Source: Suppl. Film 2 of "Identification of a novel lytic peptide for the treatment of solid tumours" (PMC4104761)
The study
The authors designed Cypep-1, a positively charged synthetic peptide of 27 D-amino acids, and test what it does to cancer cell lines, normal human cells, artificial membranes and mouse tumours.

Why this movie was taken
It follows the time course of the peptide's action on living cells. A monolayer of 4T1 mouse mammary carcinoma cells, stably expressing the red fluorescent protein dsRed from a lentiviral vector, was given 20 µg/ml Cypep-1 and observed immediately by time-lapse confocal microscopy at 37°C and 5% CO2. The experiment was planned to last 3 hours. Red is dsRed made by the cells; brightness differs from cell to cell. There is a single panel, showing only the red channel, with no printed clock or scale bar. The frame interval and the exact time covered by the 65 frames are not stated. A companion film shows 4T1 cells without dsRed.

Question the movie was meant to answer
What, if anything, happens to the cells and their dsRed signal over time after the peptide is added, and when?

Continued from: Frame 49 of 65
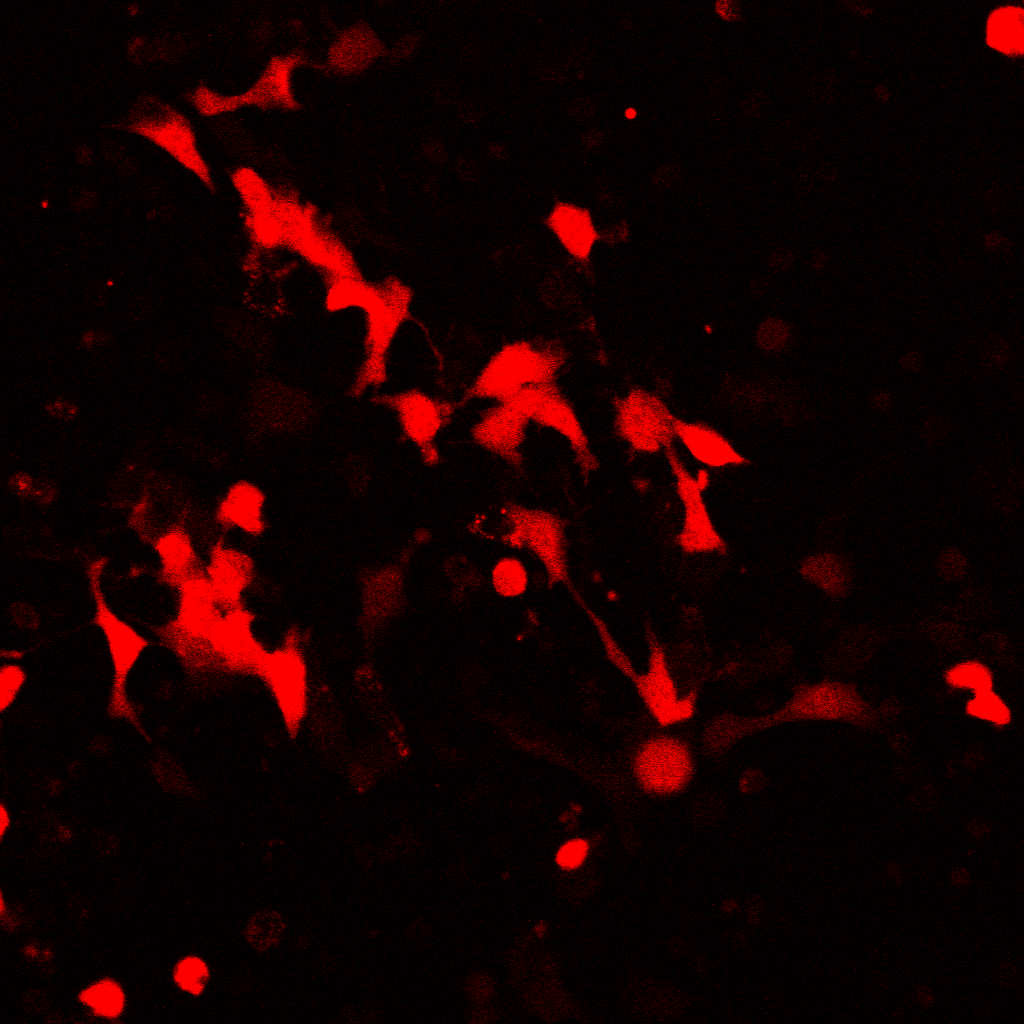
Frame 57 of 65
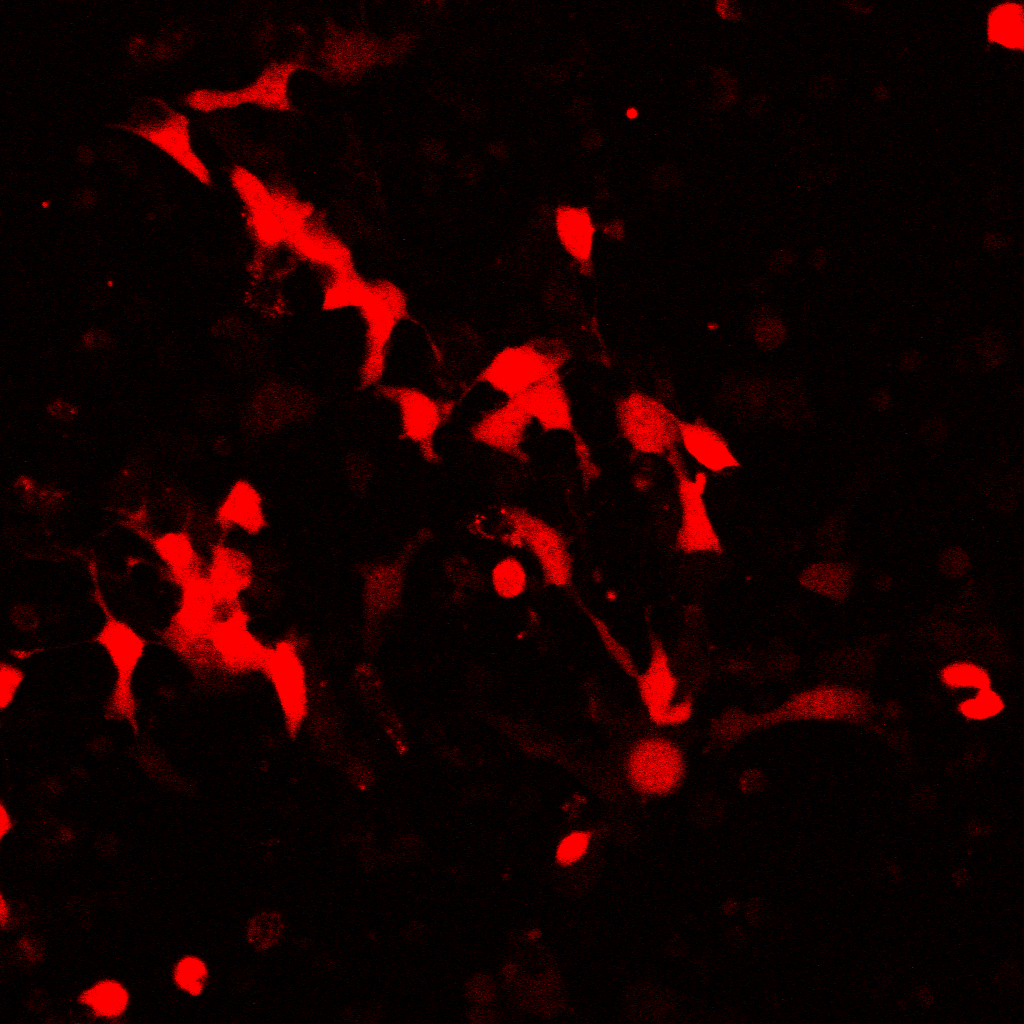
No further labelled 4T1 cell clearly empties in this interval, so the cluster of lyses just before does not continue among the labelled cells. Injury does go on around them: in the companion transmitted-light film of the same field, a scarcely labelled neighbour just below the emptied chain cell contracts and turns dark at frame 50. A quiet dsRed channel therefore does not mean a quiet culture. The survivors' membranes still hold dsRed. The ghosts do not refill, and their specks stay almost in place, so that dsRed is probably trapped in lysosomes or aggregates within the remains of the dead cells.

The surviving cells slowly retract. The left spindle draws its upper arm into a thin thread, and in the central group an arm narrows around a dark, rounded gap, possibly an unlabelled neighbour. The cell beside the round central one narrows into a curved body. Peptide stress could weaken adhesion this way, but ordinary motility remains possible. A weakly labelled cell at the upper edge flattens and looks dimmer, but its total signal does not fall as its area grows, which fits spreading and argues against leakage. The large sphere stays filled without further clear swelling, so it is not on an evident path to bursting.

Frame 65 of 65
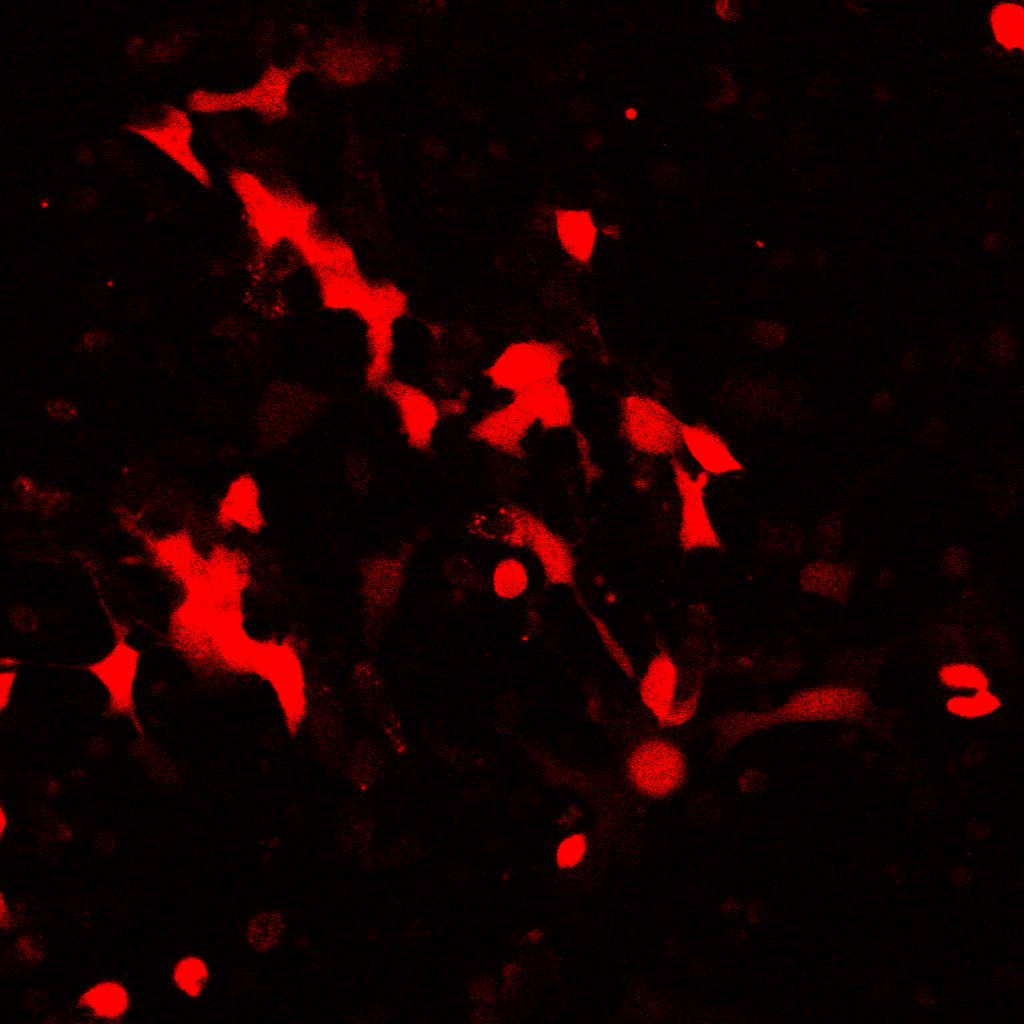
The surviving 4T1 cells end the movie still contracting and remodelling while holding their dsRed; no labelled cell clearly empties in this last interval. The left spindle gathers into a compact star on taut threads, and the cell above the large sphere pulls in its upper spike and becomes oval. The thin link between the central group and the chain's lowest cell breaks into small beads, probably because a retracting process pinched off and resealed. The left cluster closes its dim inner gap yet extends a point at its upper-left edge, so protrusion persists. The weak cell at the upper edge becomes slightly more compact and keeps almost all its signal, so it is not leaking noticeably.

Overall, six labelled cells lost their dsRed abruptly, the first at frame 17 and the last at frame 49, all after a delay, while most labelled cells kept it. This fits cell-by-cell membrane failure under Cypep-1, but a filled cell is not necessarily healthy, and without a control or time scale neither cause nor timing is settled.

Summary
The 4T1 cells use an intact plasma membrane to keep dsRed, a large soluble tetramer, inside, so sudden loss of signal reports holes large enough for protein to escape. Through frame 16, no labelled cell clearly emptied. Cells extended and withdrew processes, and some rounded, so their actin machinery was still working. A cell in the upper-left chain then lost most of its dsRed at frame 17, a spindle-shaped cell emptied over frames 21–22, and the brighter of two central neighbours emptied at frame 35. Between frames 46 and 49, a round cell near the bottom, the lower cell of the upper-left chain and a triangular cell emptied. Each loss took only one or two frames. None was preceded by obvious blebbing, though at least three cells (spindle, central and triangle) contracted first, and most left faint, speckled ghosts, as in lytic death. No further labelled cell clearly emptied by frame 65. Survivors stayed filled but often contracted. Cypep-1 probably accumulates on membranes until individual cells fail, but that mechanism is a guess.

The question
After a delay, some cells abruptly lose dsRed while most labelled cells keep it, and many survivors retract or round. Six cells emptied (frames 17, 21–22, 35, 46–47, 48 and 49). Neighbours stayed filled, which rules out general bleaching. The movie therefore shows scattered membrane failure, not rapid lysis of the whole labelled population. The companion transmitted-light film matches this field frame by frame, so it is a second view and not an untreated control. It shows chain and triangle cells turning dark and granular in place as they empty, rounded bodies settling on the field during the first ten or so frames, and scarcely labelled cells also darkening later. The dsRed channel, which marks only some of the cells, therefore probably underestimates the damage. Neither film shows that Cypep-1 was the cause. Timing is known only in frames; if 65 frames evenly covered the planned 3 hours, the first loss would fall near 45 minutes, but this is unconfirmed. Saturated cells could hide earlier leakage.

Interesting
First, ghosts keep bright specks, as in the upper-left chain and central group from frame 49 to 65. These may be dsRed in lysosomes or insoluble aggregates; tetrameric DsRed aggregates in other mammalian cells (PMC5342341). If the specks are in lysosomes, the plasma membrane failed while some internal compartments survived. The specks' persistence is clear; their identity is uncertain. A lysosomal dye and a non-aggregating red protein would test this.

Second, one central cell emptied by frame 35 while the cell beside it stayed filled to the end. Sensitivity clearly varies locally, perhaps through exposed anionic lipid, membrane repair or surface sugars; in other cancer cells, heparan sulfate protects by holding lytic peptides away from the bilayer (PMC2703650). Labelled peptide, annexin V, an impermeant DNA dye and calcium-dependent repair blockade could separate these.

Third, a lower-right spindle became a sphere, widened by about 14% between frames 21 and 28 with dimming dsRed, then stayed near that size, neither dividing nor bursting through frame 65. Its interior turned coarse and dark in transmitted light as it swelled, so a cell can hold dsRed and still look injured. Swelling through small pores fits best, but mitotic arrest or detachment is not excluded. Volume imaging, a chromatin marker and osmotic protection with differently sized polymers, alongside untreated cells, would distinguish them.

